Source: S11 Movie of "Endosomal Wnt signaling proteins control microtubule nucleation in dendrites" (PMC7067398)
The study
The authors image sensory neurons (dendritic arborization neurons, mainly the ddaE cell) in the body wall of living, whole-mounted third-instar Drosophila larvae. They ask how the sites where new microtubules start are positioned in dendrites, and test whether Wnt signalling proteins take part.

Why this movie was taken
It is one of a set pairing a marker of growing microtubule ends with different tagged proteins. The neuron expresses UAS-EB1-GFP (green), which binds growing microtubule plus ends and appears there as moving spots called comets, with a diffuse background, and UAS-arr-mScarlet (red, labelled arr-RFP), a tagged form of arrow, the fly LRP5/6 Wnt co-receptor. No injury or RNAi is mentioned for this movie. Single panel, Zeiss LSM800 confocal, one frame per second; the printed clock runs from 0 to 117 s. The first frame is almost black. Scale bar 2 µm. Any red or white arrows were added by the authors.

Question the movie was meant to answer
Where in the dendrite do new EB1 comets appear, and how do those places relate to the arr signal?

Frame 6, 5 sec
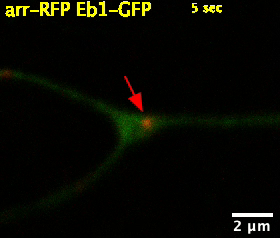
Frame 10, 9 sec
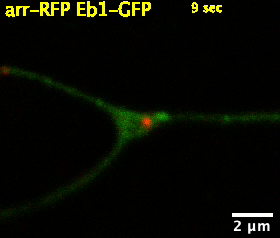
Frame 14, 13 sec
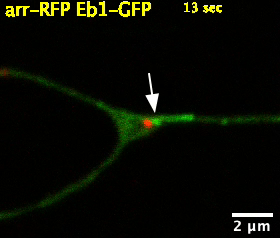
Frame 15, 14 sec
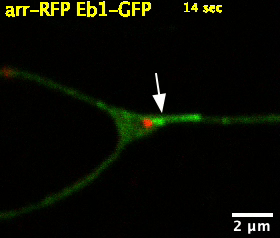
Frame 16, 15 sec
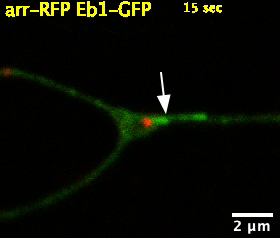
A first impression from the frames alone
A weak EB1 patch creeps toward the branch point for almost the whole movie and could be a slowly growing microtubule minus end. Seen: a weak EB1 spot at 5-16 s edges toward the junction. A patch seen from 51 s to 117 s lies on the same line. Together they cover nearly 2 µm at about 0.02 µm/s, opposite to both comets and about ten times slower, and the junction moves much less. Established: EB1 can also mark growing minus ends, and slow Patronin-dependent minus-end growth directed away from the cell body has been reported in fly dendrites. Inference: if this process is the parent, the patch has the right direction and the low speed for a growing minus end, which the notes did not consider. A sliding microtubule, slow cargo or a moving swelling remain possible. Continuity is unproven, because the comets hide the patch between about 17 and 50 s.

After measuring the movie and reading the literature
Slow EB1 patch creeps toward branch point
In one fly dendrite, a faint spot of the microtubule-end protein EB1 moves slowly toward a branch point, against the two fast comets and with a brighter stretch behind it; it is probably the slow "minus" end of a microtubule, a behaviour already known in these neurons.

First, what could not be tested. No Patronin or tubulin marker, no knockdown and no view of the cell body exist for this movie, and the speckle test that might separate growth from sliding gave no signal. What follows is one patch in one cell.

Fly dendrites are filled mostly with microtubules whose fast plus ends point to the cell body. EB1 mostly marks those fast ends. The first reader saw a faint EB1 patch moving slowly the other way and suggested a growing minus end.

The motion is real. Raw and registered kymographs show a thin line moving toward the branch point from frame 45 to the end, with a short piece in frames 7-18. Over frames 45-118 it runs at 0.37 px/s, about 0.018 µm/s by the movie's bar, raw or relative to the junction; in frames 45-76 the relative value is lower, 0.25 px/s. Both comets move the other way, 6 and 12 times faster. The early and late pieces do not line up on one straight path, so a single object must have slowed while comets hid it.

The patch is also the front of a brighter stretch. EB1 is 21-29% higher behind it than ahead in 3 of 3 late windows, and already about 20% higher before the comets. Positions brighten as the front passes, although one control position also brightened and a stationary step of similar size lies near x=260. Process width differs by 7% at most. Red at the patch is about what bleed-through gives, but red does not follow the green step, so that account is incomplete.

Together this fits a microtubule whose front end advances. That the end is a minus end is inferred from direction and speed. I put growth of a minus end at about 70% and sliding of a whole microtubule at about 15%.

Slow lines recur in 2 of 5 other movies; the other 3 could not be tested. In S2, where the soma side is given, one tracked line runs away from the soma at 0.009 µm/s, unevenly, against a comet at 0.085 µm/s. It did not show the trailing step. S3 lines were seen by eye only.

The authors' Fig 3B plots such lines without remark in what I read, Fig 6E ignores the patch, and their Discussion cites Patronin-driven minus-end growth. The nearest paper I opened says slow minus-end candidates overlap EB protein in Drosophila, citing Feng et al. 2019, which I could not open. So this is an unremarked example of a known behaviour. Only the moving EB1 step, seen once, may be extra. The scale bars of Fig 6E and the movie disagree, so ratios are safer than speeds.

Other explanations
1. A whole microtubule sliding away from the soma, minus end first: about 15%. It predicts the same moving edge; not excluded.
2. A slow plus end of an outward-growing microtubule: about 8%. Plus-end-out comets are about 10% in control dendrites. Against: 6-12 times slower than both comets here.
3. Slow cargo or an arr endosome: about 4%. Red at the patch is in the bleed-through range, but red does not step with green, so a weak arr contribution is not excluded. Cargo would not leave a brighter stretch.
4. A moving swelling or calibre change: about 2%. Width differs by -1 to +7% while EB1 differs by 21-29%; there is no membrane or fill marker.
5. Drift, focus or bleaching: about 1%. The line is present raw and registered.

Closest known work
Nearest paper that I opened: PMC9714909. C. elegans PTRN-1 puncta move slowly anterograde and may mark minus-end growth; it says they did not overlap EBP-2 'as was the case in Drosophila', citing Feng. Same: slow minus-end candidates moving outward in dendrites, and EB overlap attributed to flies. Different: other animal, Patronin homologue imaged, no EB overlap.

Nearest known overall, not opened: Feng et al. 2019, 'Patronin-mediated minus end growth is required for dendritic microtubule polarity', PMC6605808. Reading failed, so its speeds and images are unchecked; title seen in reference lists.

PMC6438692 (passages): Patronin is needed for minus-end-out dendrites; EB1 polarity only in the passages found.
PMC11703082 (passages): cites Feng in its references only, in what was found.

Left as new: one example (1 patch, 1 cell) of a moving EB1 intensity step behind the slow end. I could not check whether Feng et al. already show it.

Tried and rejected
The first registration call failed and was rerun. Junction drift: rejected as the whole cause (5 px against about 37 px). Arr cargo: not supported, not fully excluded. Swelling: not supported. Growth versus sliding by speckle correlation: no usable signal. Trailing step at the S2 line: not repeated, brightness fell at 3 of 5 measurable positions and rose at 2; a static bulge and bleaching confound it. A second S2 comet fit crashed and was dropped. S6, S10 and S13: not testable. S3 lines were not measured. Attempts to read or find Feng 2019 failed.

